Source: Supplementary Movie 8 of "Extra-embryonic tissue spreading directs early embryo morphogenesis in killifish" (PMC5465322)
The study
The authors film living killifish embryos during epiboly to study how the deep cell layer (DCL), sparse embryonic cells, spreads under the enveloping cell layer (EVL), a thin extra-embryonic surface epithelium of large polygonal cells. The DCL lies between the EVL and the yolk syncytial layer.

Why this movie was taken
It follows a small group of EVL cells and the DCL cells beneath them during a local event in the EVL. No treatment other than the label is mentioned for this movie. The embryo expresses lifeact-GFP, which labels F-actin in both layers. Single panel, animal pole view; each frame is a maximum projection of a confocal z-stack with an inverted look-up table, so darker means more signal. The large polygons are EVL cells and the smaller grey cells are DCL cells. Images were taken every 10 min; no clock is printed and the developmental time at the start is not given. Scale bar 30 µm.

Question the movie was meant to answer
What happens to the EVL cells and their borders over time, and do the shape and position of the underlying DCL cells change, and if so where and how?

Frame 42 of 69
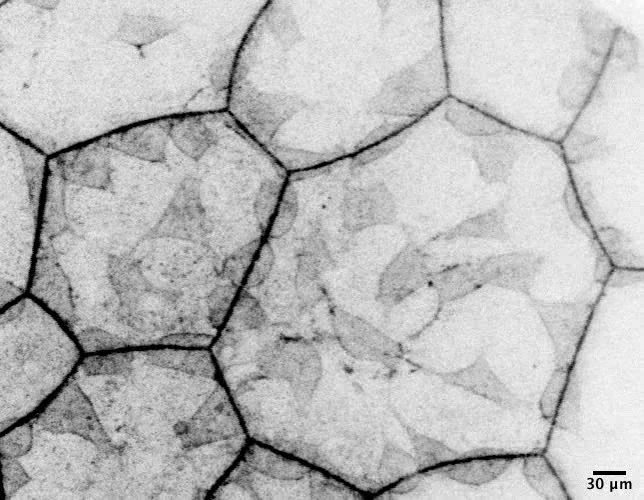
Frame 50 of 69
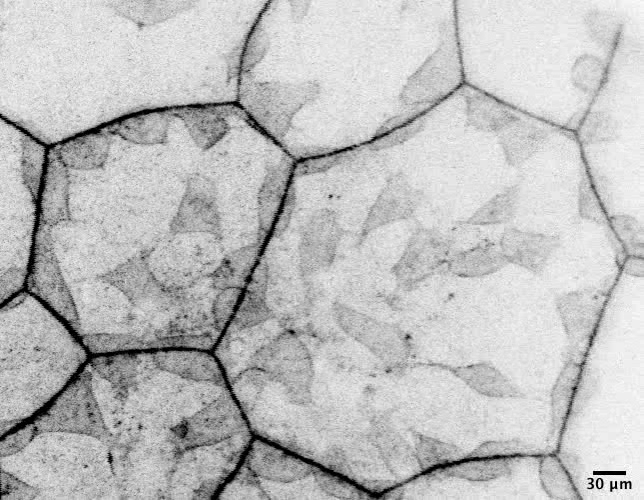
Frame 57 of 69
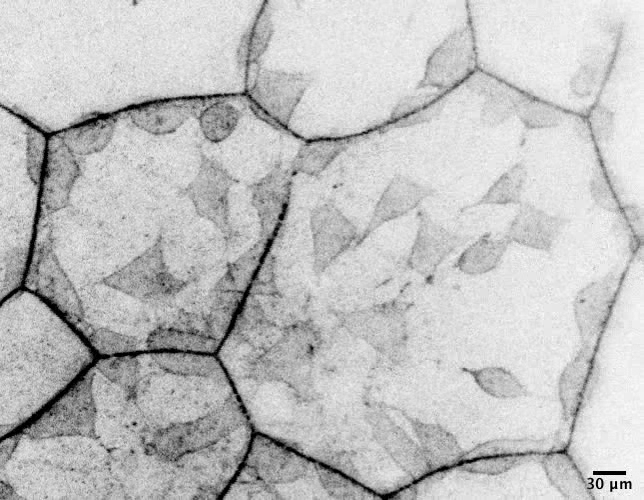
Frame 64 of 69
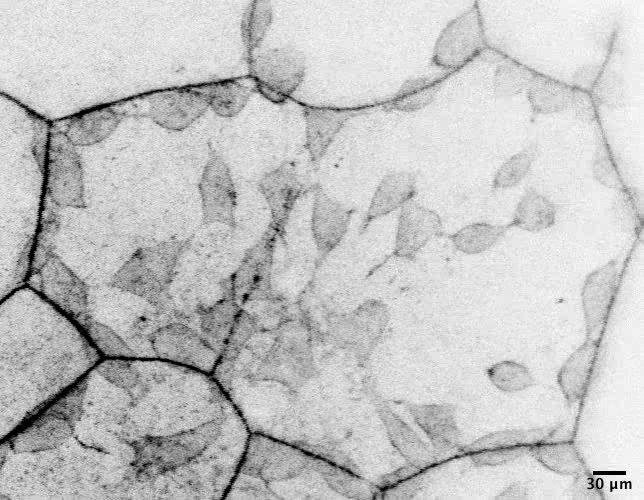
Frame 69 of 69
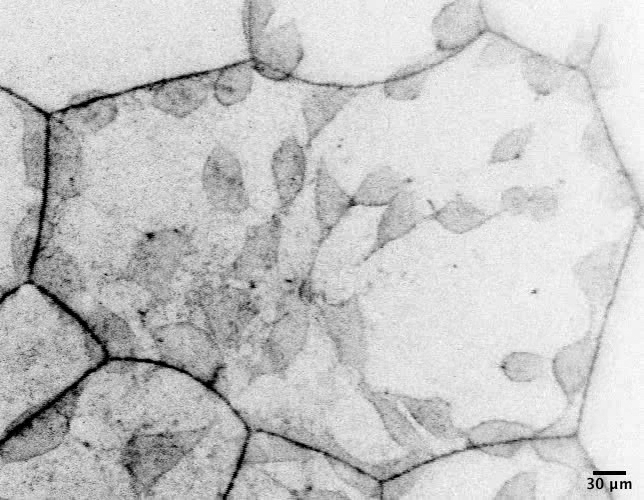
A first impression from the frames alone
A step in diffuse signal between the two EVL cells seems to disappear around fusion, a possible built-in test of cytoplasmic mixing. Frames: for much of the movie the left-hand polygon has a darker, grainier interior than the central cell, with a step at their shared belt. By frames 61-69 the interior looks more like one smooth gradient, while the EVL cell below stays darker than the fused territory across an intact belt. Inference: if the step goes only after the belt opens at its upper vertex (about frame 52-53), diffuse lifeact-GFP is probably mixing, which would support membrane fusion over loss of junctional actin alone. The left-hand polygon may already be paling by frames 43-50, so mixing could begin before the belt breaks, or the paling could be independent. Embryo curvature, bleaching and deep cells below confound a judgement by eye.

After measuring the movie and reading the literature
No sign that two fusing cells shared contents
In the one fusion filmed, the faint brightness difference between two fish surface cells was nearly gone hours before their shared wall broke and did not shrink afterwards, so the movie gives no sign of large-scale mixing of this label when the wall opened.

Two tests this claim needs cannot be run here: single slices free of deep cells, and a true cytoplasmic label. What follows rests on one border in one movie.

When two epithelial cells fuse, soluble label should even out between them. The first reader thought the faint lifeact-GFP haze did this in the two central EVL cells, and proposed it as a built-in test of membrane fusion.

The belt event is real and sharp. Its upper end is intact at frame 52 and has lost almost half its depth at frame 53; loss then runs downward until little is left by frame 69.

The haze does not follow it. The left cell was about 1.2 times darker than the adjacent central cell in the first two hours. The ratio drifted to about 1.0 by frames 25-44, hours before the belt opened, and was 1.04-1.18 afterwards, depending on the band. Over the break, left versus whole central cell rises from 1.59 to 1.79. When I digitally mixed the two cells, a 25% exchange would have brought this to 1.56 and darkened the distal centre relative to the top cell to 1.10; it is 1.04. An exchange of 10% or less would be lost in background drift.

What changes is the field. The central cell pales by 20%, the top cell, whose borders stay closed, by 18%, the far left cell by 7% and its upper-left neighbour by 9%. Contrast between neighbours with intact borders also declines in two other movies, though one pair first rises. A plain position gradient explains only 30% of the paling, so the cause is open; expansion, dilution, bleaching and curvature are inferences.

Some measurements lean towards mixing. The left cell pales relative to the lower cell (0.77 to 0.68) and 4.4% more than position predicts, and its side near the former belt pales fastest after about frame 55. But the excess was larger before the break, 7.8%, the central cell shows no matching gain, and the left corner keeps pace with the top cell across a closed border.

None of this argues against fusion: the haze may largely be bound cortical actin or optical background. The paper states fusion and, in the figure made from this movie, plots deep-cell eccentricity only. In fly epidermis cytoplasmic GFP equalises, and does so before the border breaks down, in 11 of 11 cases; non-sister fusion has been counted in zebrafish EVL. An early or small exchange here is not excluded. A cytoplasmic dye or mosaic label is needed; this haze cannot supply the test.

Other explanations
1. Mixing of this signal starting at belt opening: at 25% or more, about 2%; small (about 10% or less) about 10%. For: L excess paling 4.4%, L/B fall, faster paling of Lnear after 55. Against: L excess larger before the break, no gain in C, L/C rises.
2. Mixing hours before belt loss (about 7%). For: local difference fades at frames 13-36; L pales in excess at 36-52; in fly epidermis GFP mixing precedes border breakdown. Against: L/TL 1.61 to 1.67 and L/T 1.56 to 1.86 over frames 13-44, so L does not lose signal relative to these while the step fades; a difference returns at 45-56; the fly lead is more than 10 min, not hours.
3. Fusion is real but the label cannot report it (bound cortical actin, optical background). Compatible with the best explanation and not excluded; my negative result is therefore no evidence against fusion.
4. DCL crowding artefact at the belt: contributes; the gradient-fit step swings from +15 to -16.
5. Splice or display jump at the break: no jump in frame differences at 52-53. Very unlikely.

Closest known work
Nearest: PMC13597085 (opened), wound-induced syncytia in fly pupal notum. Same: cell-to-cell GFP variability and mixing used to prove epithelial fusion; mixing preceded border breakdown in 11 of 11 cases and gave a consistent level across the two cells. Differs: true cytoplasmic GFP, wounding, minutes; here lifeact, unwounded, no equalisation.
PMC5465322 (opened, source): same event, called fusion; no mixing measurement seen.
PMC8034978 (opened): zebrafish EVL; multinucleate cells from failed abscission in rab25 mutants, and non-sister cell fusions counted. No mixing test in the passages read.
PMC7860123 (search abstract only): fly wound syncytium by fusion and endoreplication.
Left as new: nothing positive; only that this movie's haze does not pass as a mixing test.

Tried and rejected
Narrow-band profiles beside the belt: contaminated by DCL cells. Gradient-plus-step fit: unstable sign, not used. Hinge fits: L/T and Lfar/T hinge at frame 52, coinciding with the break, but L becomes relatively darker, opposite to dilution into C; others hinge at 41-57. My first claim that paling follows position was narrowed after the plane fit explained only 30% of it. Percentiles 70, 80, 90 agree in direction for L/Cfar. Frames 66-69 are hard to read because DCL crowding darkens L. Visible steps elsewhere are detected (T|L 1.47-1.65; C|B up to 1.50). Limits: 8-bit compressed maximum projection, unknown display scaling, hand-set vertices, one event.

